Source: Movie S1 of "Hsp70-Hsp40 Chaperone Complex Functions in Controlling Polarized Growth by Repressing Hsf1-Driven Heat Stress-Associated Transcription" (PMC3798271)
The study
The authors use the rod-shaped fission yeast Schizosaccharomyces pombe, which grows at its cell tips and divides by a medial septum, to ask how heat stress and the associated transcription relate to polarized growth. They compare wild type with deletion mutants.

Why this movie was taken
To follow living cells of four genotypes over many hours. Layout, as labelled: wild type (WT, top left); ssa2Δ, lacking the Hsp70 chaperone Ssa2 (top right); tea1Δ, lacking the polarisome protein Tea1 (bottom left); mas5Δ, lacking the Hsp40 chaperone Mas5 (bottom right). Log-phase cells were moved to ONIX perfusion chambers with liquid YES medium at room temperature; no heat shock is described for this movie. Transmitted light (called bright-field in the figure legend, DIC in the methods), 100x objective, no fluorescent marker. Background brightness differs between panels. The printed clock (hours:minutes) runs from 00:00 to 08:20 over 101 frames, about 5 min apart if evenly spaced. No scale bar is visible.

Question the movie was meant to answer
Where and when do cells of each genotype extend, and how do the genotypes compare?

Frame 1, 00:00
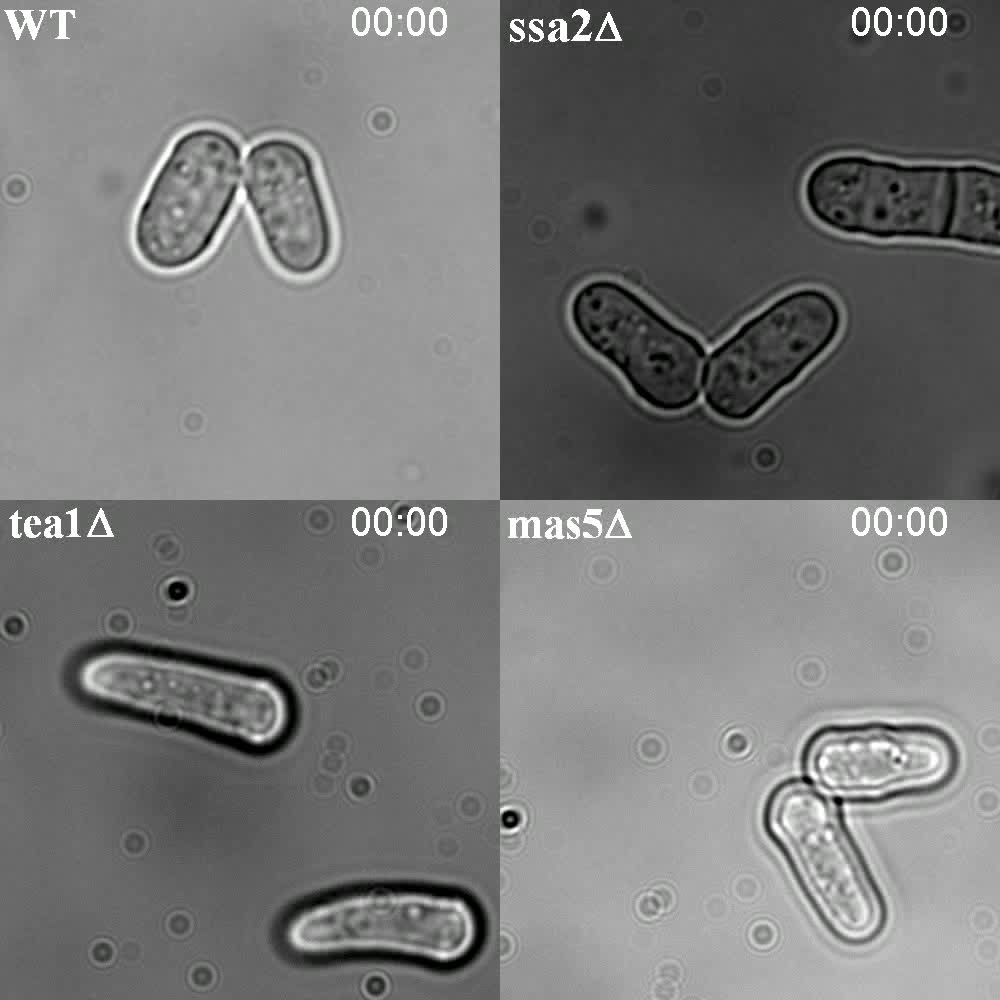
Each fission yeast cell is a walled rod that lengthens only at its ends, where active Cdc42 organises actin cables and secretion to deliver membrane and wall-synthesising enzymes, while turgor drives expansion. In wild type, other work shows that the old end, inherited from the mother, grows first after division. The new end, made by the septum, joins later in G2 (new end take-off, NETO), and extension stops for mitosis and septation. Microtubules carry Tea1 to the tips, marking them as growth sites; without it, cells often grow from one end and can bend or branch. Ssa2 and Mas5 are chaperones that help proteins fold, and Mas5 also restrains the heat-shock factor Hsf1, so their loss could disturb growth even without heat.

The wild-type, ssa2Δ and mas5Δ pairs, short cells touching at one end, are probably newly divided sisters; if so, the contact marks the new ends and the free tips are the old ends. Another ssa2Δ cell still has a septum across it. The two tea1Δ cells lie apart, one gently curved, so their end histories are unknown. All four strains keep a rod shape here; a single frame cannot show which tips are growing.

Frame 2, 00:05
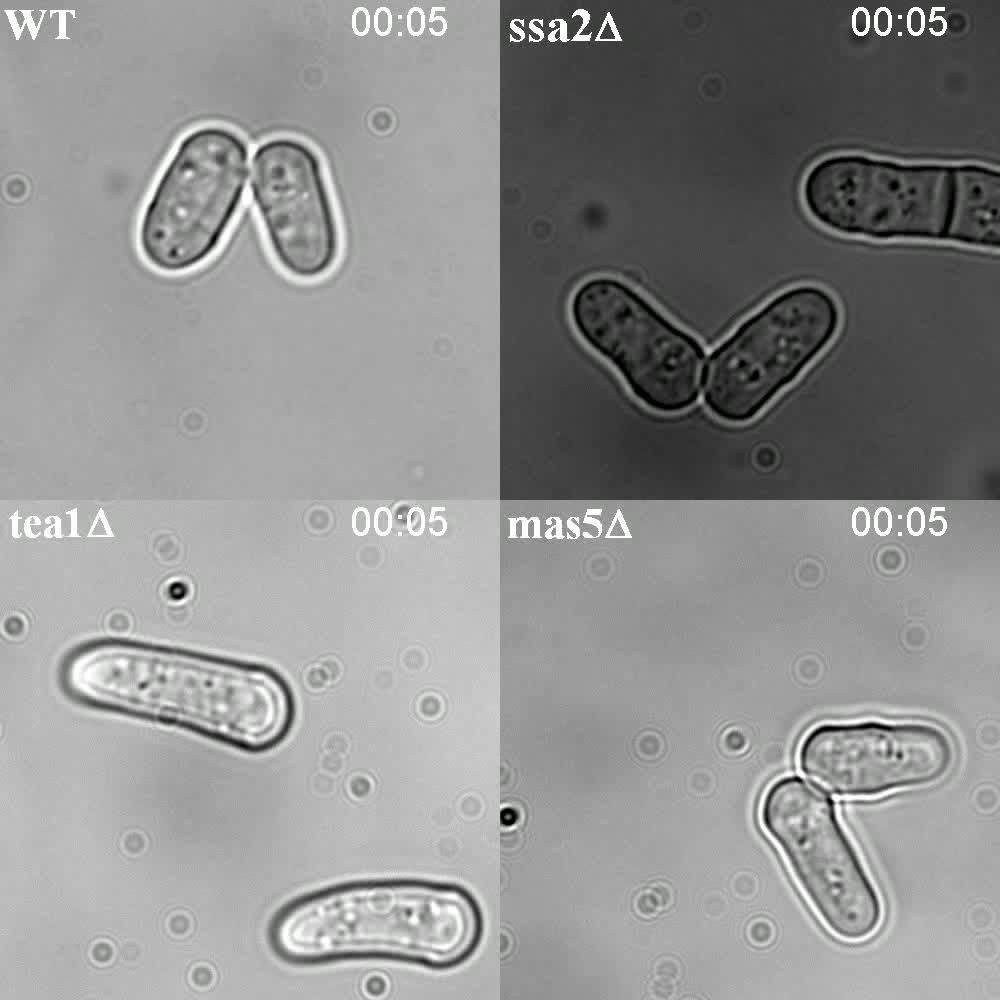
No strain shows tip extension that can be told apart from small shifts in cell position and focus. That fits the pace of wall growth: in other work, fission yeast tips advance by only a few hundredths of a micrometre per minute, so five minutes would add perhaps 0.1 to 0.2 µm, a small fraction of a cell length. Absence of visible growth therefore does not mean that any tip is idle, and the genotypes cannot yet be ranked.

The tea1Δ cells look different mainly because focus and background brightness changed, which moves the apparent cell edge; the curved cell keeps its curve. The ssa2Δ septum still spans its cell with no cleft at its edges, so the daughters have not begun to separate visibly. Cytoplasmic granules, probably lipid droplets or small vacuoles, sit in different places in several cells, consistent with a mobile cytoplasm, although refocusing also brings different granules into view.

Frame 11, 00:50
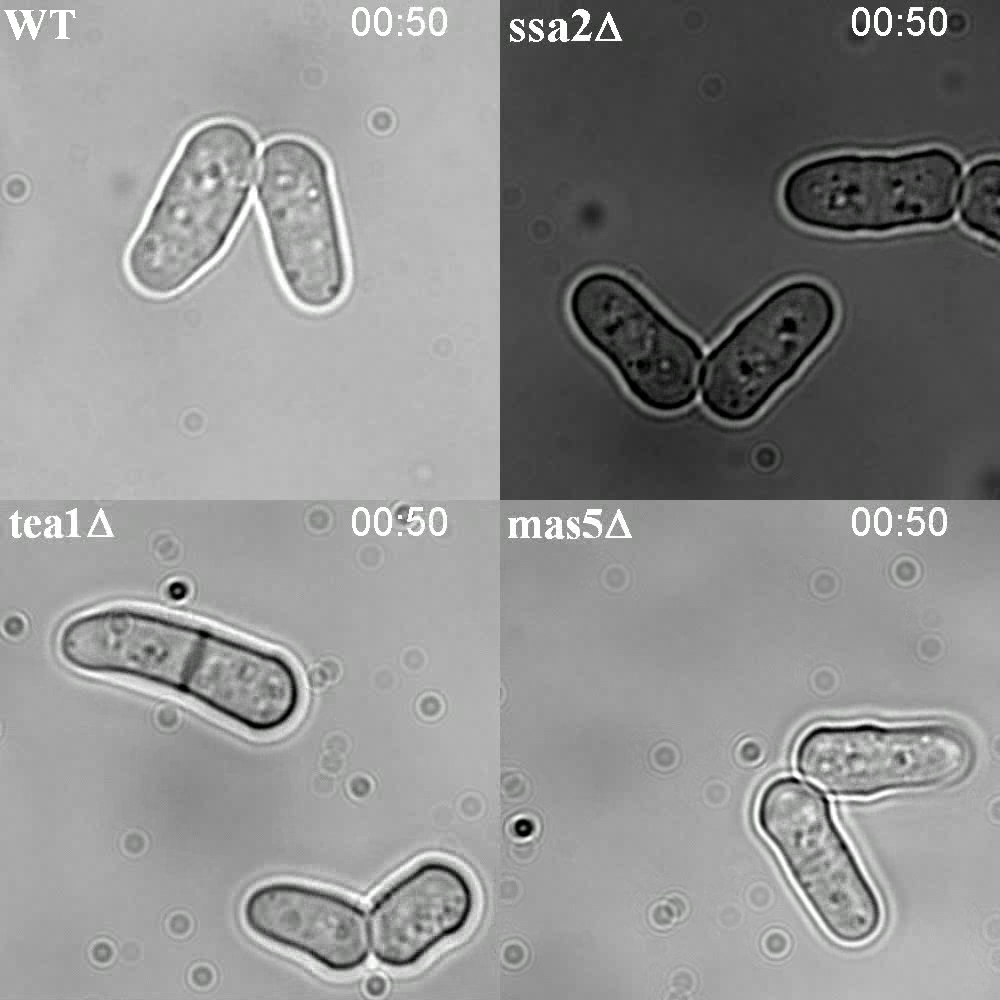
The wild-type sisters are in their growth phase. Each is roughly a quarter longer, with most of the extension at the free tip, the presumed old end, while the contact end adds little. This fits monopolar growth before NETO, with secretion and wall synthesis focused at one pole. The upper mas5Δ cell also extends at its free tip. Its sister lengthens only slightly and shows a faint transverse band by 00:50, possibly an early septum. The touching ssa2Δ pair hardly lengthens.

Both tea1Δ cells are dividing, so their nearly constant length probably reflects the normal pause for mitosis and septation rather than a Tea1 defect. In the curved cell, a septum is faint at 00:30 and distinct by 00:40; by 00:50 its daughters have hinged apart. The other cell's septum is clear by 00:40. The septated ssa2Δ cell split by 00:20, and its visible daughter lengthened, partly because the new pole rounded out. Glucanases probably digest the primary septum, letting turgor bulge the new ends. Cell-cycle stage therefore confounds any ranking so far.

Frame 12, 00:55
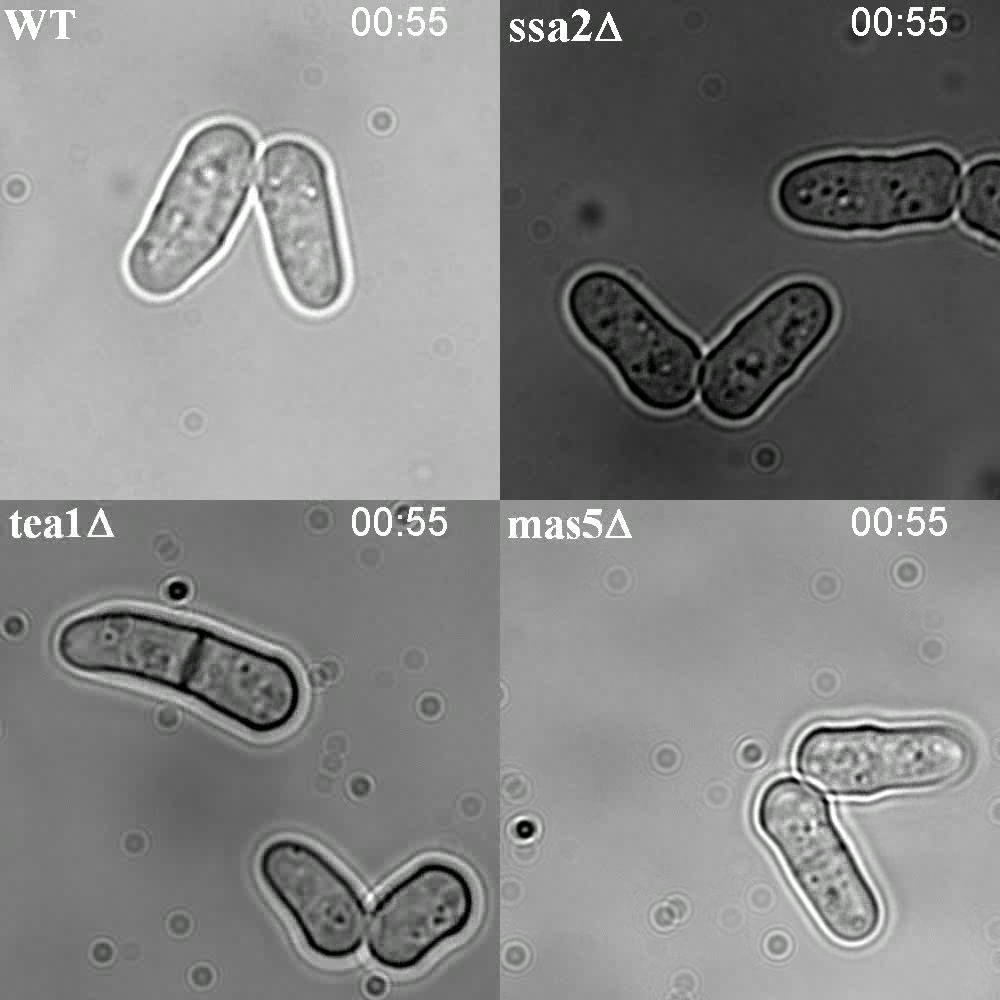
The already hinged tea1Δ sisters have swung further around their remaining attachment. One daughter pivots by roughly 25 to 30° in five minutes while keeping nearly the same length, and the other hardly moves. The large displacement of its free tip is therefore rotation, not growth. The sisters still touch on the inner side of the V while their new ends part on the outer side, which suggests that the wall joining them gives way unevenly. In other work, the glucanases Eng1 and Agn1 degrade the primary septum (PMC10890454), and turgor pushes the new ends outward. A similar release probably drives this pivot, perhaps helped by medium flow.

The other tea1Δ cell keeps its complete septum without an obvious cleft, so it remains at an earlier stage of separation. The lower mas5Δ cell keeps its faint transverse band near mid-cell, so it is probably starting to septate. Wild type, mas5Δ and ssa2Δ show no tip extension clearly above focus changes, as expected over five minutes, so this interval does not help rank their growth.

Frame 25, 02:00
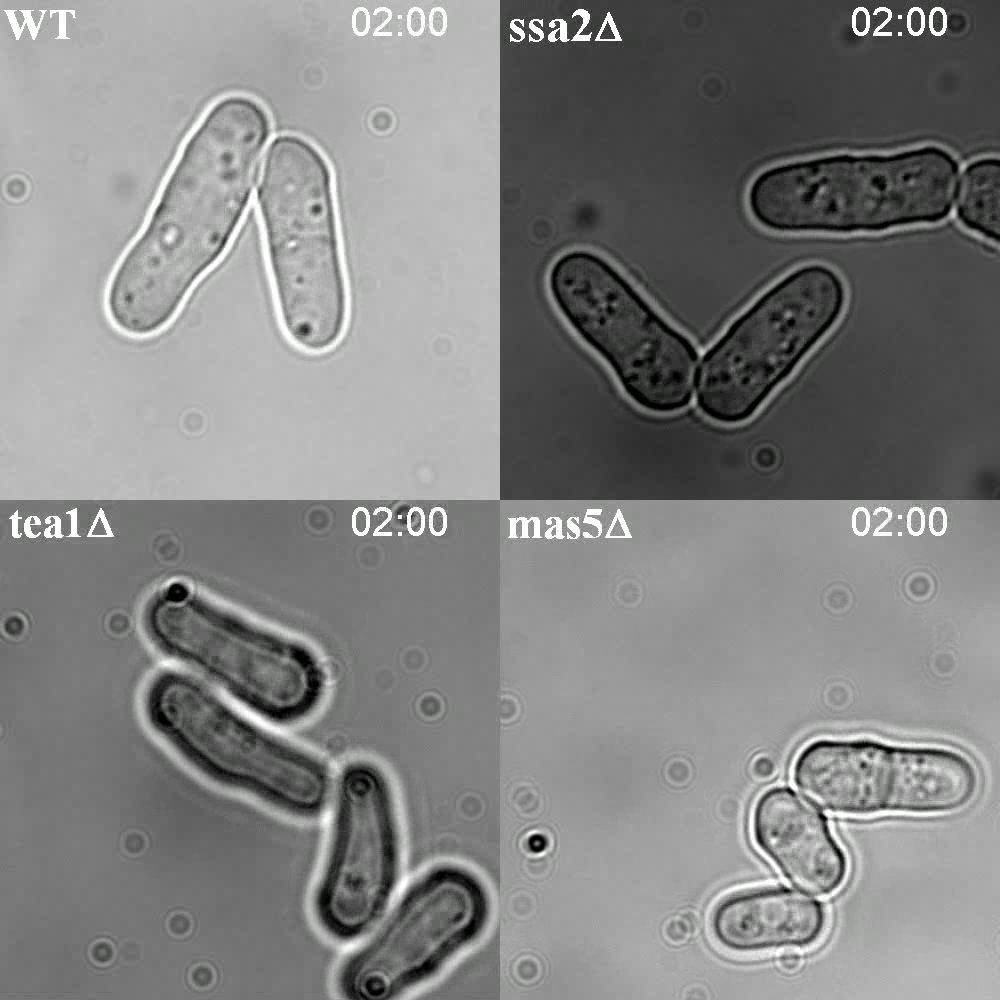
The tea1Δ sisters now show where growth resumes without Tea1. After the septated cell splits by 01:00, one daughter folds alongside the other, then lengthens from its old end until it meets a neighbouring cell. Its sister instead advances at the septum-derived new end, reaching a stationary particle. The second pair repeats this opposite choice. In other work, a tea1Δ daughter that inherits an old end with no history of growth grows only from its new end (PMC13741952), so this probably reflects cortical memory rather than random polarity.

The longer wild-type sister now gains length at both ends, consistent with NETO; the other has a faint mid-cell line, possibly a septum. ssa2Δ cells extend more slowly, mostly at free ends.

The mas5Δ cells barely lengthen because both are dividing: the lower has a clear septum by 01:05 and splits by 01:20, and the upper shows a faint septum at 01:35 that is clear by 01:45. They were therefore probably well into the cycle at 00:00, rather than newly divided, unless mas5Δ cells divide unusually short.

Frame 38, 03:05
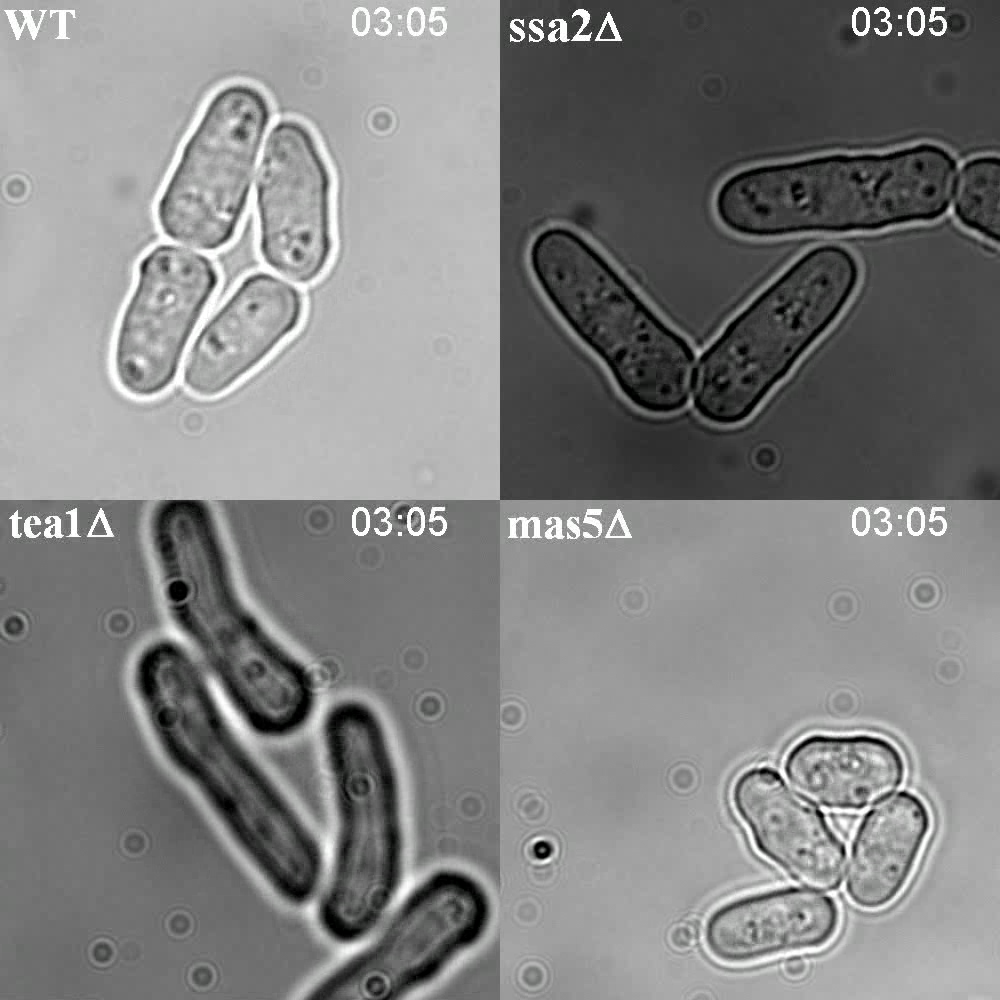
The tea1Δ cells are in sustained one-ended growth. The upper daughter keeps extending from its septum-derived new end, passing the stationary particle and veering off its original axis, while its opposite end holds still. Its sister advances only at the old end, sliding past its neighbour, and the other pair also lengthens from one end each. Without Tea1, the second tip probably fails to recruit growth machinery, and the active zone can drift from the cell axis.

The ssa2Δ cells also extend at their free, presumed old ends while contact ends stay fixed, but more slowly, with no septum visible; NETO may be late or weak.

Wild type instead divides. The faint line at 02:00 was a septum; that cell separates by 02:25, and its sister, septated by 02:15, separates by 02:45. Little extension follows as the new ends round out.

The upper mas5Δ cell splits by 02:10 and its daughter pivots inward. All four mas5Δ cells are short and lengthen modestly, favouring division at small size.

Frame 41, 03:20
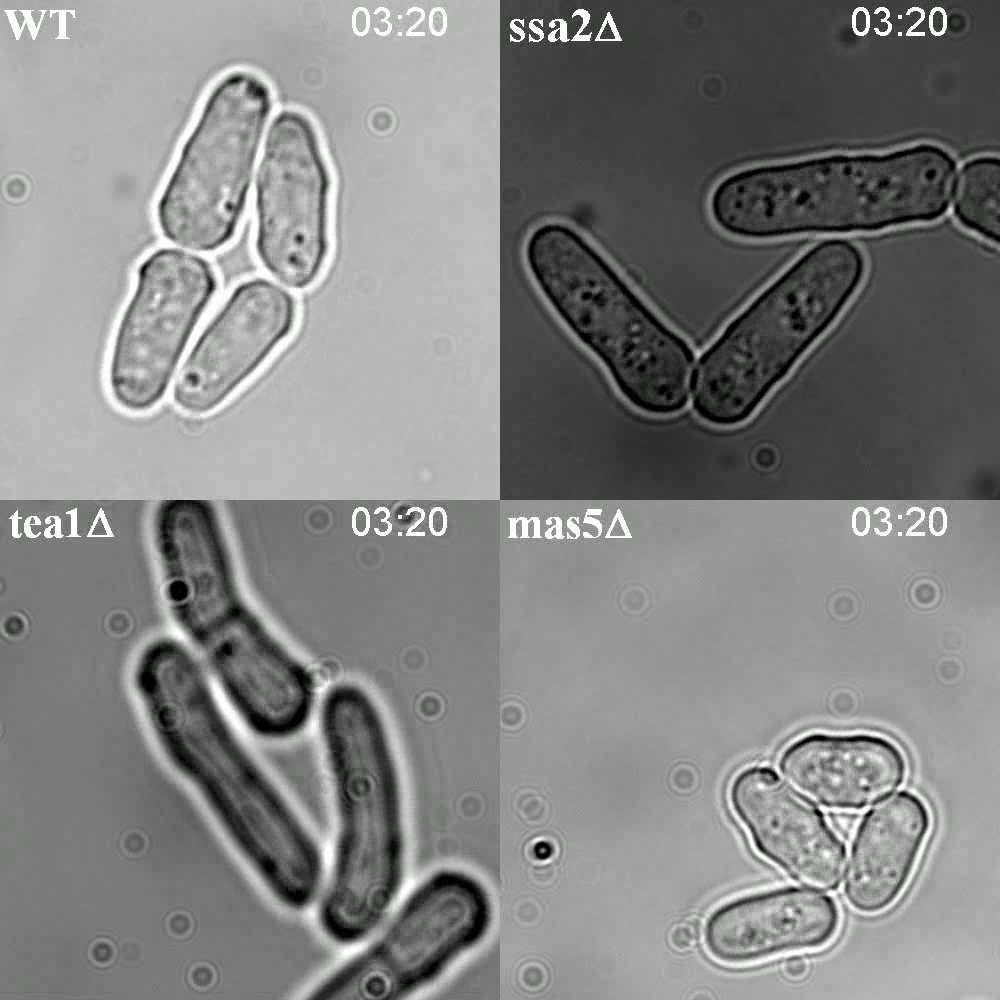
Two tea1Δ cells stop a growth phase to divide. The bent upper cell has a distinct septum at 03:20, about 2 h 40 min after its mother's was clear, and the cell at the panel edge has one too. Neither was distinct at 03:15, though septum assembly probably began earlier and focus affects visibility. The bent cell's septum lies near its kink, so one daughter will inherit mainly the older, non-growing half and the other mainly recently made wall. A neighbouring unseptated tea1Δ cell still extends at one tip while its opposite end stays put, so losing Tea1 does not block fast one-ended growth.

All four wild-type cells have resumed extension, mostly at tips facing away from the cluster's centre, presumably old ends. ssa2Δ free tips advance less. mas5Δ cells barely lengthen although they separated before the wild-type cells, so recent division alone no longer explains their lag; slow growth is likely.

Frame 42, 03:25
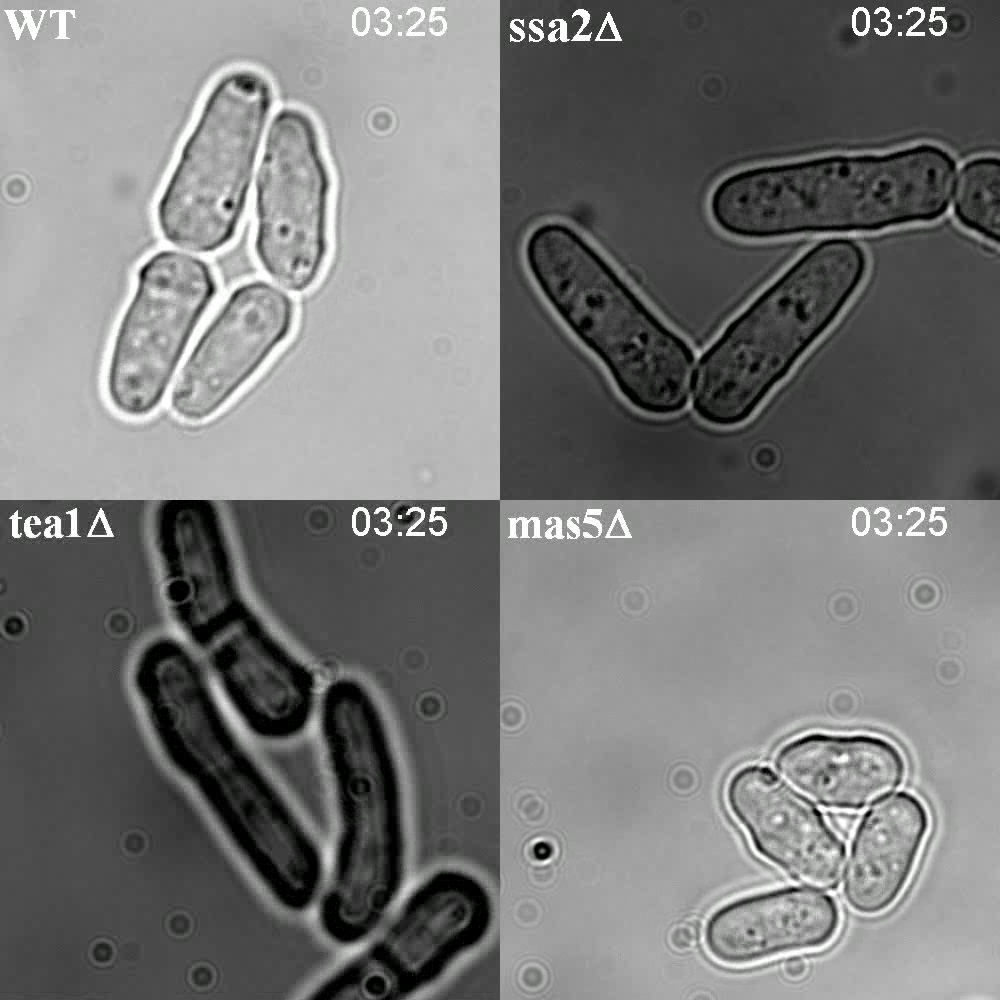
The two dividing tea1Δ cells remain between septum assembly and daughter release. Each septum still spans its cell, with no cleft at its edges and no new hinge: the bend in the upper cell predates this division. Glucanases have probably not yet weakened the septum and surrounding wall enough for turgor to part the daughters. That is unsurprising, because the earlier tea1Δ pairs took about 10 to 20 minutes from a distinct septum to visible hinging or splitting. The septa and walls look heavier mainly because focus and brightness changed, so this is not evidence of wall thickening.

The lower wild-type cells' outward tips sit very slightly farther out, compatible with continued old-end growth but close to the focus error. ssa2Δ shows no clear extension, and the tiny outward shifts in mas5Δ could be cells nudging one another. Granules have rearranged in several cells, consistent with a mobile cytoplasm. This interval adds little to the growth ranking.

